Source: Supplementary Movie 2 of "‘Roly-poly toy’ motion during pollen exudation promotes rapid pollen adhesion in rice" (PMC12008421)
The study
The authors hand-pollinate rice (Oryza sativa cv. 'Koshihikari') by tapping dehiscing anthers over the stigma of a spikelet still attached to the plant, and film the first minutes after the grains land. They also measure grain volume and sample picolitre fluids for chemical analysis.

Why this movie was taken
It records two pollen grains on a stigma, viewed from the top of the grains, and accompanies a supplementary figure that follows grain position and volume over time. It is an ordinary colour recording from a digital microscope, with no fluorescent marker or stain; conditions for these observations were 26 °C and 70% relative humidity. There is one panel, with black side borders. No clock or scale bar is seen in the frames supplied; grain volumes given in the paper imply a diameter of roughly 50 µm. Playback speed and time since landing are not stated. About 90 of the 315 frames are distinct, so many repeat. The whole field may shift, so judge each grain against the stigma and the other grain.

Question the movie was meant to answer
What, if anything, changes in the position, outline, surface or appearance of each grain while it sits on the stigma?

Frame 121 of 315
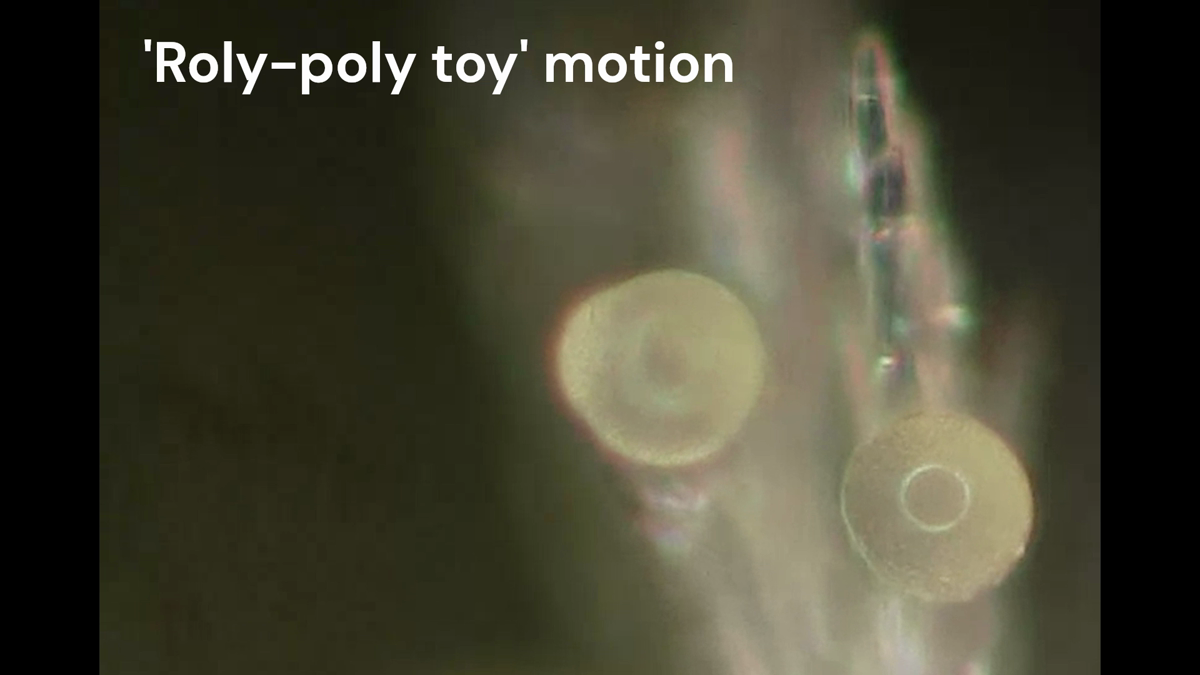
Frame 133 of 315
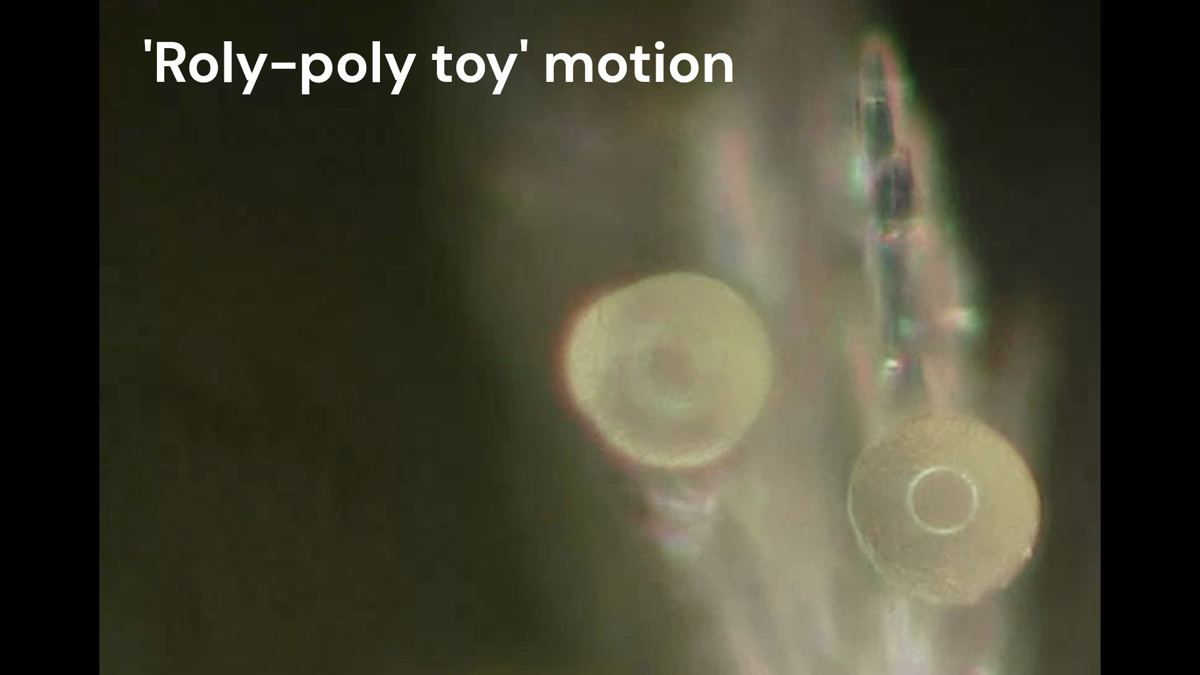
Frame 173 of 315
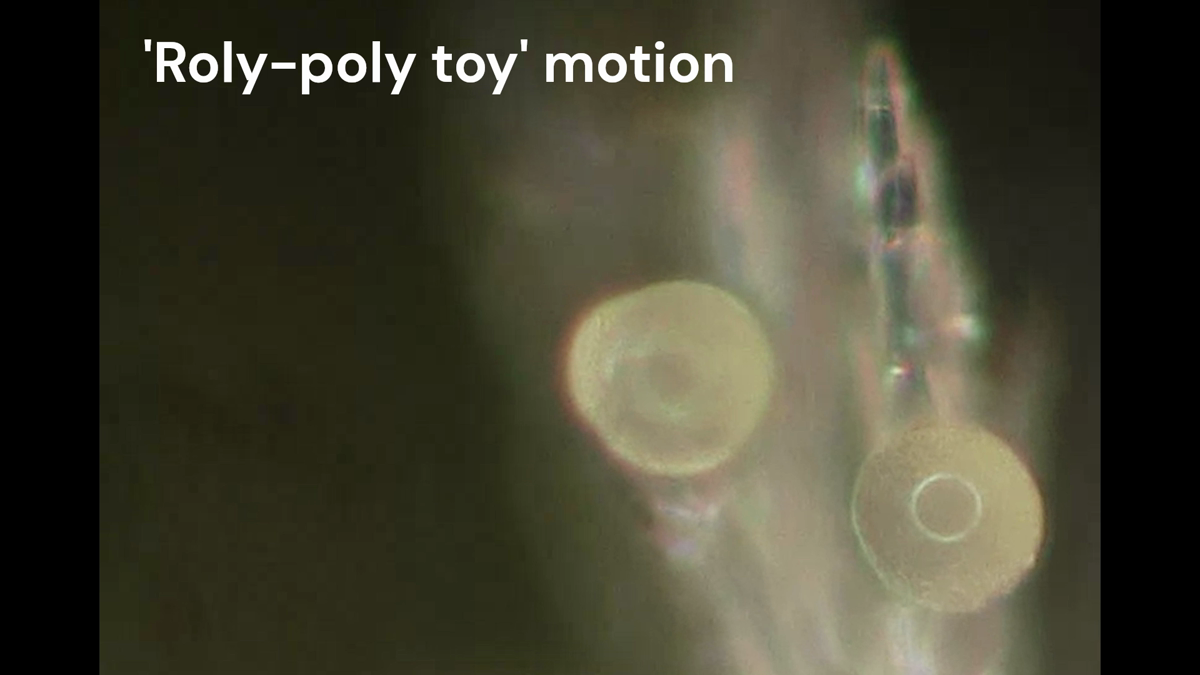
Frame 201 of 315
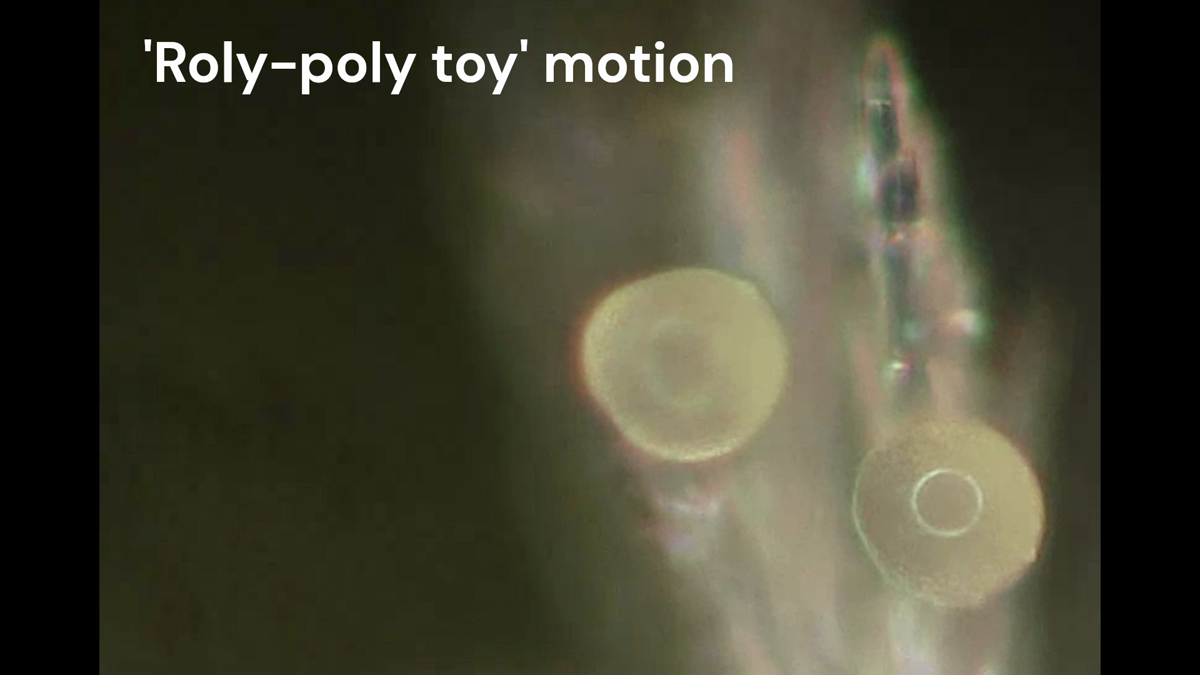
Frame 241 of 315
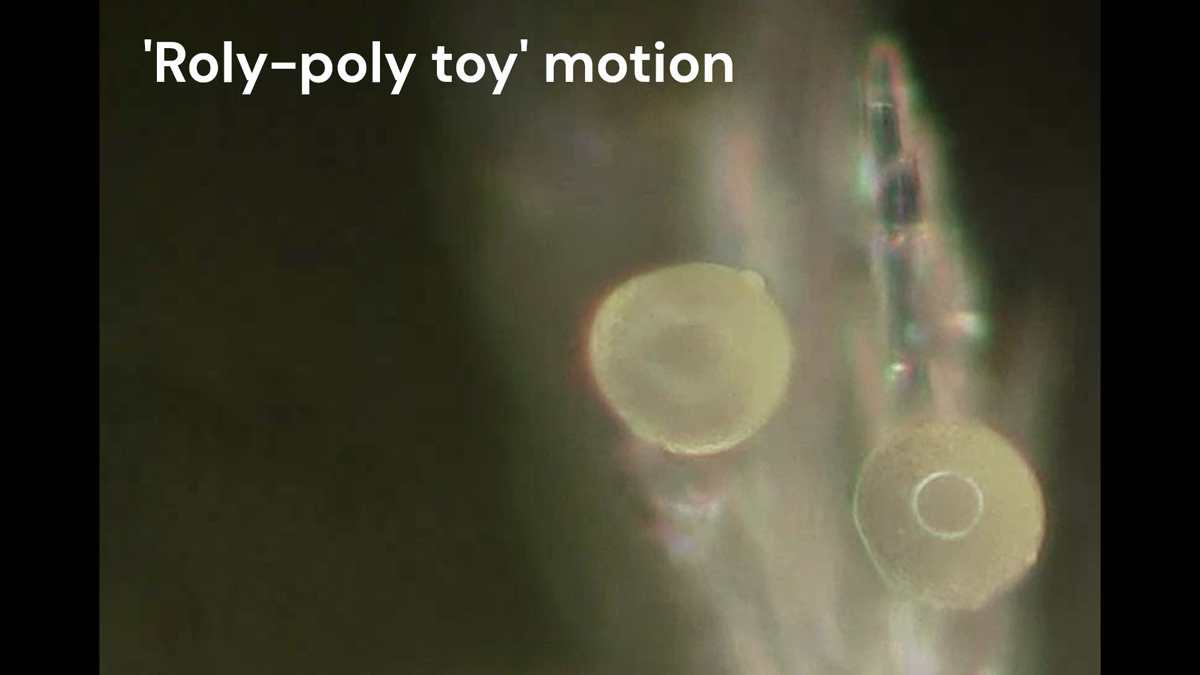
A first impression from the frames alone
A slow lean ends in a quick reversal of one grain only. Seen: the grain leans slowly away from the branch up to about frame 188, then between frames 188 and 206 moves toward the branch and stigma tip, past its starting place. The branch and neighbour do not make this step. Known: at this size adhesion and capillary forces can far exceed weight, so a gravity-driven toy is an unlikely literal model. Inference: strain stored slowly at a hidden contact (pollen coat, bending stigma cell, advancing meniscus) is released suddenly, a stick-slip event. For the plant, such a turn could bring fresh wall or the pore toward the stigma. Only one reversal is seen.

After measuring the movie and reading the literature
A rice pollen grain leans, then snaps back
On the stigma, one of two filmed rice pollen grains creeps 2 to 3 micrometres one way over about six seconds, then swings about 6 micrometres the other way, over half of it in a quarter of a second, while its neighbour makes no such step; the paper's own supplementary plot already shows this reversal.

What cannot be tested comes first: no movie shows the contact under the grain, the edge of the liquid, the direction of gravity, or any dead grain or bead. The movement can therefore be measured, but its cause is inferred.

A rice grain on a stigma sweats fluid within about 20 s and then shifts on it. The reversal is real in 1 of the 2 grains here, once. Relative to the sharp branch, grain #1 creeps 2.8 um (2.1-2.2 um against the blurred support), mostly in the first 5 s, then nearly stops. Between frames 195 and 203 it moves 3.6 um in about 0.27 s, the two largest steps of the recording. A smaller hop and a decay of about 0.45 s follow, ending about 4 um past its start. The reversal is 6.3-6.5 um against every reference tried. The neighbour shows no step, and the visible support shifts no more than at other times. Times assume 30 frames per second, which matches the 23-33 s window of Fig. S3.

As an observation it is not new. Fig. S3C plots the lean, jump and overshoot in the same second. My x path agrees with it; my y change is much smaller, and I could not explain why. The authors call it a detour and name surface tension and frictional resistance as well as gravity. What their one-second spacing hides is the form: plateau, snap, second hop, tail.

The stick-slip reading is only partly supported. A snap with a decaying tail fits a liquid edge coming unpinned, and surface tension should far exceed weight at this size (inference). Against it: one cycle only, no recoil detected, and lean-then-reversal in 0 of 2 Movie 1 grains. There, grain A steps 3.2 um after rest with no opposite lean, and grain B glides about 20 um without a step. Abrupt steps thus occur in 2 of 4 grains.

An equally simple cause is fresh exudate joining the liquid foot. A knob appears at the grain's edge as it moves, and the authors label similar bumps in Movie 1 exudation; but here it is seen only after motion begins. The field's largest jolt came 0.7 s earlier. Five smaller ones did nothing and jolts do not correlate with grain steps, yet a delayed trigger is not excluded.

Whether the pore turned toward the stigma cannot be told; the paper says the same. Contact-line pinning is known physics, and my searches found no other report of pollen turning on a stigma. The added value is modest: sub-second kinetics of one event. Side views at high frame rate with dead grains and beads would decide.

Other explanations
1. New exudate joining the foot (inside the family above, 25%). FOR: a knob is visible by frame 201-203; bumps appear around the Movie 1 moves; Fig. S3B shows steeper volume loss of grain #1 from 27 to 32 s. AGAINST: the knob is seen only after motion starts and may be rotated into view; exudation is frequent, so coincidence is likely.
2. Gravity toy with settling starch, the authors' lead idea with surface tension. FOR: a turning grain fits; grains are polar (Fig. S1). AGAINST: force estimate; a snap after a plateau is unlike steady settling. A tipping instability is not excluded. About 12%.
3. Vibration or air current. FOR: largest field jolt 0.7 s before. AGAINST: no field motion at the step, neighbour unaffected, five earlier smaller jolts without effect, r = -0.03. As main cause about 8%; as a delayed trigger of another mechanism it is not excluded.
4. Hidden stigma cell springing back. FOR: contact unseen. AGAINST: visible support shift is within its null. About 10%.
5. Artefact. AGAINST: the reversal is 6.3-6.5 um against every reference; neighbour steady. Under 2%.
Remaining about 13%: unknown.

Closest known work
Nearest: PMC12008421 (source, opened). Same event plotted at 1 s spacing, with surface tension and friction invoked. Left as new: only the sub-second form of one reversal, the neighbour and support controls, and the matching abrupt step in 1 of 2 Movie 1 grains.
PMC5467241 (opened, passages): rough particles held in metastable positions by contact-line pinning; same kind of pinning, but oil-water, silica, and no sudden reversal.
PMC6435648 (opened, passages): sugary bee-pollen fluid gives rate-dependent capillary-viscous adhesion; supports viscous drag, but pulled by a probe and not on a stigma.
PMC9501020 (opened, passages): adhesion of pollen to glass and ageing; no spontaneous motion in the passages read.
PMC4667246, PMC10269432 (abstracts only): contact-line stick-slip of evaporating drops; no grain.
Searches for pollen turning or rolling on stigmas returned no other such report.

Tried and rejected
First circle fit started off-centre; its frame-1 value and early grain #2 values were discarded and redone. Outline-difference sizing of the knob failed from single-ray errors. Movie 1 tracking before frame 589 and after about 1000 lost its references and is unused. The 'behind upper' template fell to correlation 0.46 and is ignored. The support's raw steps of 1.5 and 1.1 px at the event first looked like possible recoil; the before/after null showed nothing unusual. Reproducing the y amplitude of Fig. S3C with four references failed. Rotation was not measured: no mark on the grain was shown to be fixed to its body.

